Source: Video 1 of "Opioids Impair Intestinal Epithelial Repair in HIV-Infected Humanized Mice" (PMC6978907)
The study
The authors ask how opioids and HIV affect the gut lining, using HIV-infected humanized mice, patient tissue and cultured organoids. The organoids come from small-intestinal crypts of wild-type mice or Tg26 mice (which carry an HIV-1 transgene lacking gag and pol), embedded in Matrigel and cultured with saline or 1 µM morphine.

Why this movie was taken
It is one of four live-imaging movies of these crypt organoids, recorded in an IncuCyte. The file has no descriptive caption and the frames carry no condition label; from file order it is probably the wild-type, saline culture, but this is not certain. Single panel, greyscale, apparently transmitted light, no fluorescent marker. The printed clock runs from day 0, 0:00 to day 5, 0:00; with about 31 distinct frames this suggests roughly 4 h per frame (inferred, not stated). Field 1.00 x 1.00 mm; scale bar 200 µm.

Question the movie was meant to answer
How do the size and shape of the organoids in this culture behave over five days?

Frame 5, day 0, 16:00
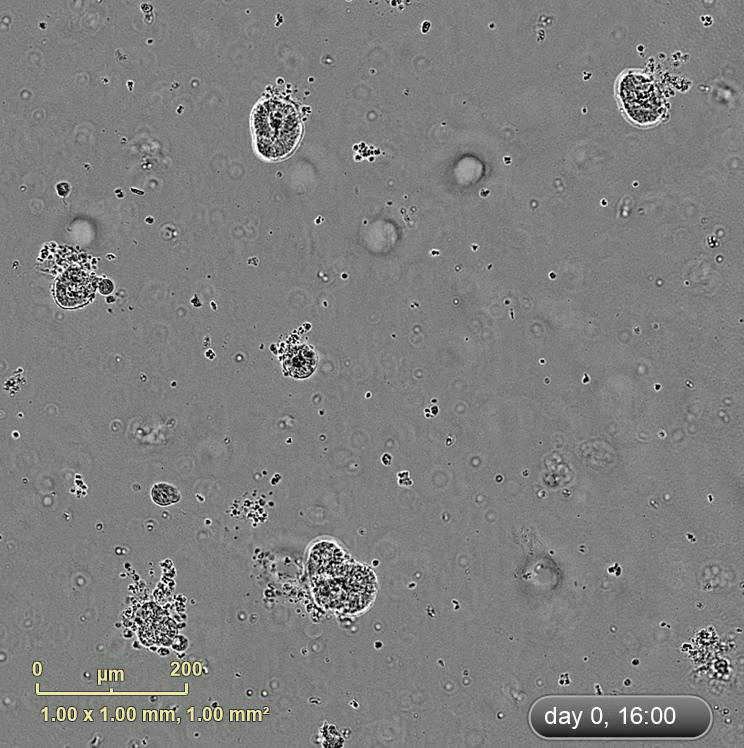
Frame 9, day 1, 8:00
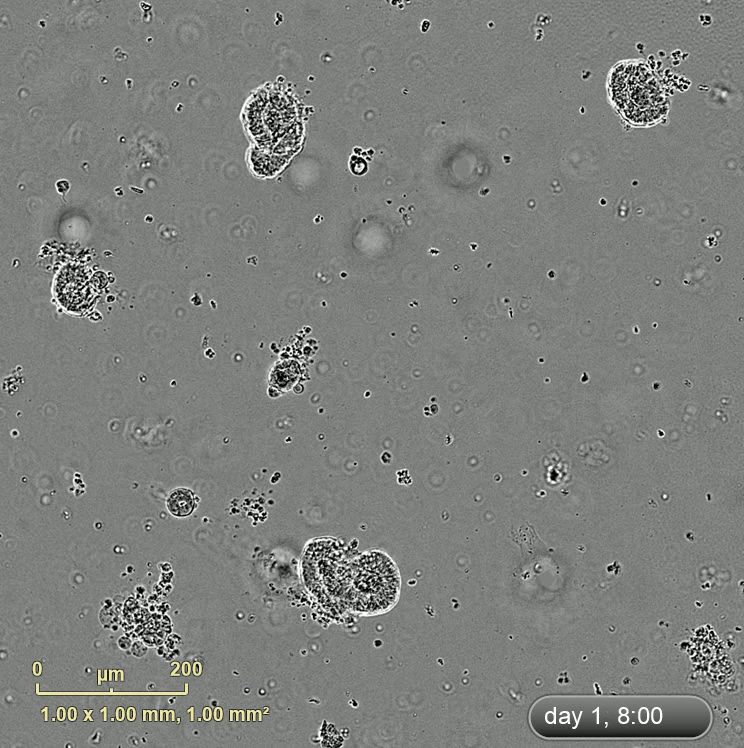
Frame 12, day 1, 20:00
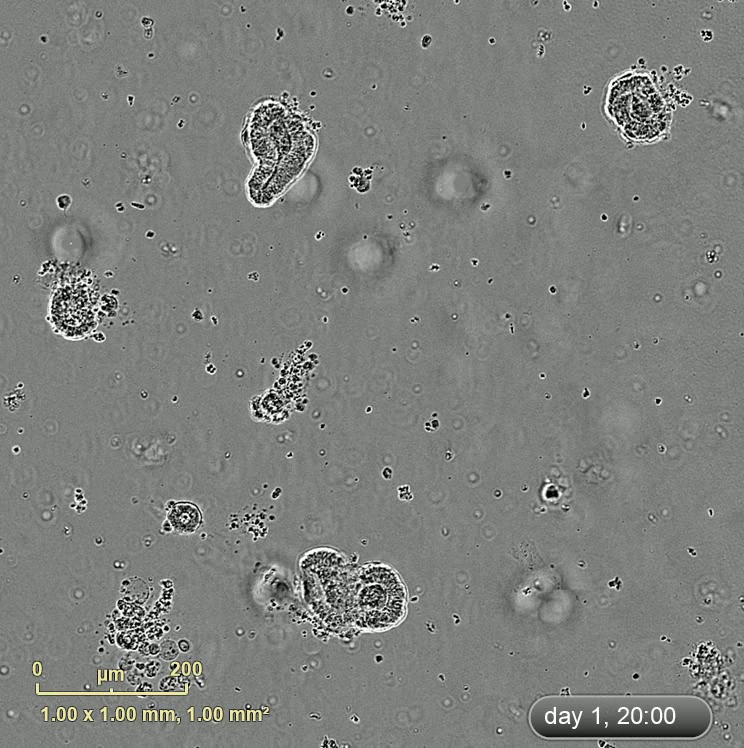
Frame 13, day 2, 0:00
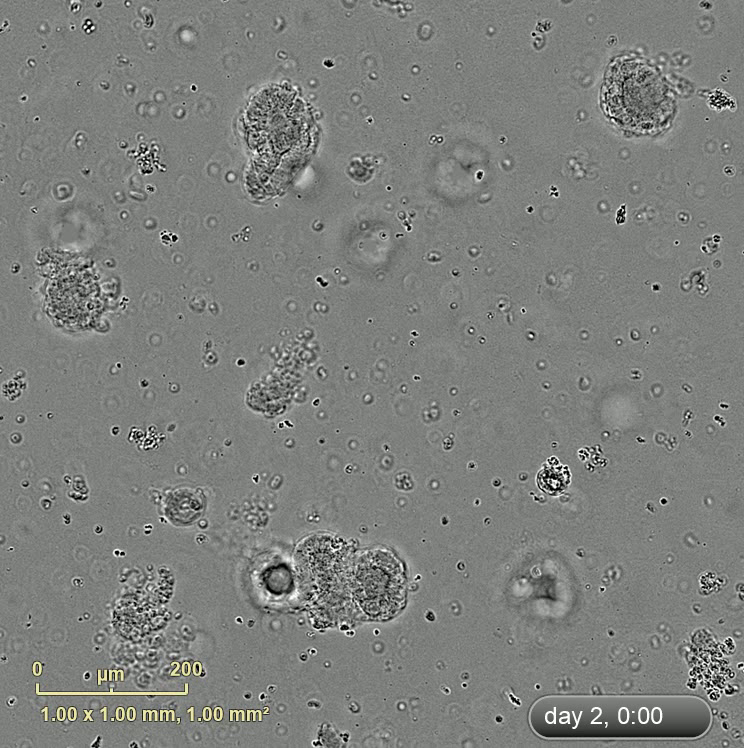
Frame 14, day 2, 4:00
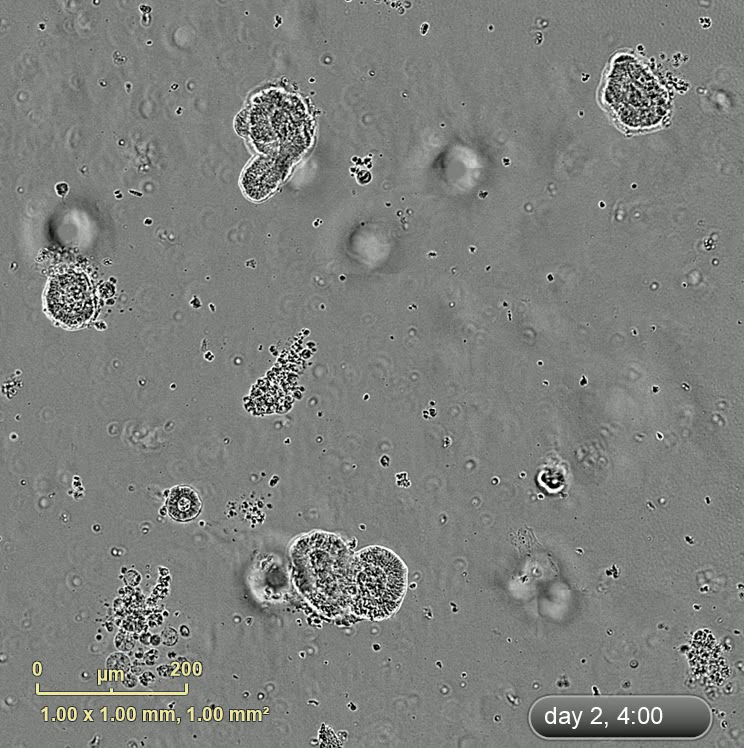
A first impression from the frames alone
A small attached satellite sphere may be incorporated and become, or mark the site of, the shoulder bud. Frames: a separate round cell group, roughly 20-25 µm across, sits on the left body from day 0, 4:00. During day 0 it shifts from the lower right flank to the right shoulder and stays attached through about day 3, 8:00. It then stops being distinct. At day 4, 0:00 the shoulder knob appears at about the same place and rounds up into a stalked bud. The notes treat the knob as ordinary bud outgrowth and never track the satellite. Knowledge: intestinal epithelial fragments and cysts can fuse when they touch. Inference: the bud may come from a fused second clone, or the satellite may supply a local cue such as a Paneth or stem cell. Either would mean that not every crypt in a 'single' organoid comes from its own symmetry breaking, which would bias bud counts. A loose dead clump that happened to sit where a bud later emerged remains possible.

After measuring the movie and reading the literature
Dying cell clump sits where a bud emerges
A small round cell clump stuck to one growing mini-gut never grew, broke up into dark grains and was pressed thin by the expanding wall just before a bud rose at that spot; it looks like dying debris rather than a second mini-gut that became the bud, though the movie misses the moment that would show where the debris went.

An organoid from one crypt is usually assumed to make its buds from its own wall. The first reader noticed a small sphere on one slow-budding organoid and asked whether it became, or marked, a later bud. What would settle this, a lineage or death marker in three dimensions, does not exist here, and the handover falls between 4-hour frames.

The sphere is real: one satellite, about 24 µm wide at day 0, 4:00. Its apparent move to the shoulder is mostly the body reorganising beside a nearly fixed clump. A bud rises there on day 4, within about 10° of its bearing.

Its behaviour is that of dying material. Its dark area stays near 310-410 µm² for over three days and then falls, while its host grows from 90 to 132 µm and a free sphere nearby from about 50 to 87 µm. Its smooth rim breaks into dark grains. A bright boundary separates it from the wall until day 3, and the wall advances on it and presses it thin. A living second clone that became the bud is therefore unlikely (about 4%). Death itself is inferred from shape.

Where the remains went is less certain. Most of the dark mass disappears within two frames. At day 4, 0:00 the inner bud tip is darker than all but 1.6% of 857 sampled wall sectors, although another bud of the same body later reaches a lower value. Grains outside the new rim may belong to a separate speck. Uptake of a dead clump is thus possible (about 14%); Paneth cells can engulf dying neighbours. Against it, a second clump on the same body stays outside the wall until last seen.

Does debris mark bud sites? By hand count, buds arose at 2 of 8 debris-contact sites, both on this body, and at 0 of 5 on other organoids, two of which hardly budded. Nine of 11 buds counted on five organoids lay away from a clump. The chance model gives 4-12% for both clumps on this body, with choices made afterwards.

Video 3 appears to show two growing organoids coalescing; fusion of living organoids is already published. The source paper measures area, villi and Ki-67; Figure 5A identifies this field as wild-type saline.

Conclusion: the observation holds and second-clone incorporation is not supported. Passive displacement of dying debris beside an ordinary bud is the likeliest account (about 78%), for this one event only.

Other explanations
1. Dead clump taken into the wall at the future bud: about 14%. For: the dark mass vanishes between frames 22 and 24 and the tip is unusually dark at frame 25; Paneth cells engulf apoptotic neighbours in enteroids. Against: no uptake seen; dispersal or leaving focus explains the loss; the second clump stays outside.
2. Living second clone fuses and becomes the bud: about 4%. For: same place and time; two growing organoids appear to coalesce in Video 3, fusion is published. Against: no growth, fragmentation, persistent boundary.
3. The clump cues the bud site without being absorbed: about 4%. For: 2 clumps near 2 buds of one body; in a model with four buds at least 50° apart, both clumps within 8° has probability 0.04 and within 15° 0.12; one clump 0.18 and 0.33. Windows and clumps were chosen after seeing the data, and the debris cap was left out. Against: 0 of 5 debris sites on other organoids made a bud there, though two of those five organoids hardly budded at all.
4. Focus or registration artefact creates the satellite: under 1%; it is sharp in almost 20 frames.

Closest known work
Nearest: PMC7903752 (opened), light-sheet imaging of living cholangiocarcinoma organoids that touch, open into each other and join as one layer, and of touching organoids that do not fuse. Same: contact of two epithelial bodies. Differs: both living; the satellite here does not grow.
PMC6937314 (opened): two-colour mouse intestinal organoids from mixed stem cells, with one colour lost during growth. Differs: deliberate mixing of living cells.
PMC9906427 (opened): review reporting that Paneth cells engulf apoptotic neighbours in irradiated enteroids. Nearest to rival 1; differs because this clump is external and uptake is not seen.
PMC6400930 (opened): Wnt8a-carrying apoptotic bodies taken up by basal stem cells stimulate division. Nearest to a cue; different tissue.
PMC7644937 (opened): review of organoid crypt formation by symmetry breaking. PMC9388485 (opened): nuclei merging, not organoid fusion.
Left as new: nothing established; only an untested possibility that an attached dying clump is taken up at, or biases, a bud site.

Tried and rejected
- Satellite as a growing clone: rejected on flat then falling area.
- Grains outside the rim as proof of exclusion: withdrawn; they line up with a separate speck.
- Dark tip as proof of uptake: not accepted, but not dismissed; 1.6% of 857 correlated sectors over frames 14-29 are as dark at frame 25, and another bud reaches 72 at frame 27.
- Site coincidence as proof of a cue: post hoc and 2 of 8 sites by hand count.
- First sizing of the comparator spheres used wrong coordinates; corrected in a check, where frames after 22 fail for one sphere and are not used. The second sphere (52 to 119 µm) was not used because its mask may include neighbours.
- No search returned a direct report of debris-directed budding; the search covers titles and abstracts of open papers only.

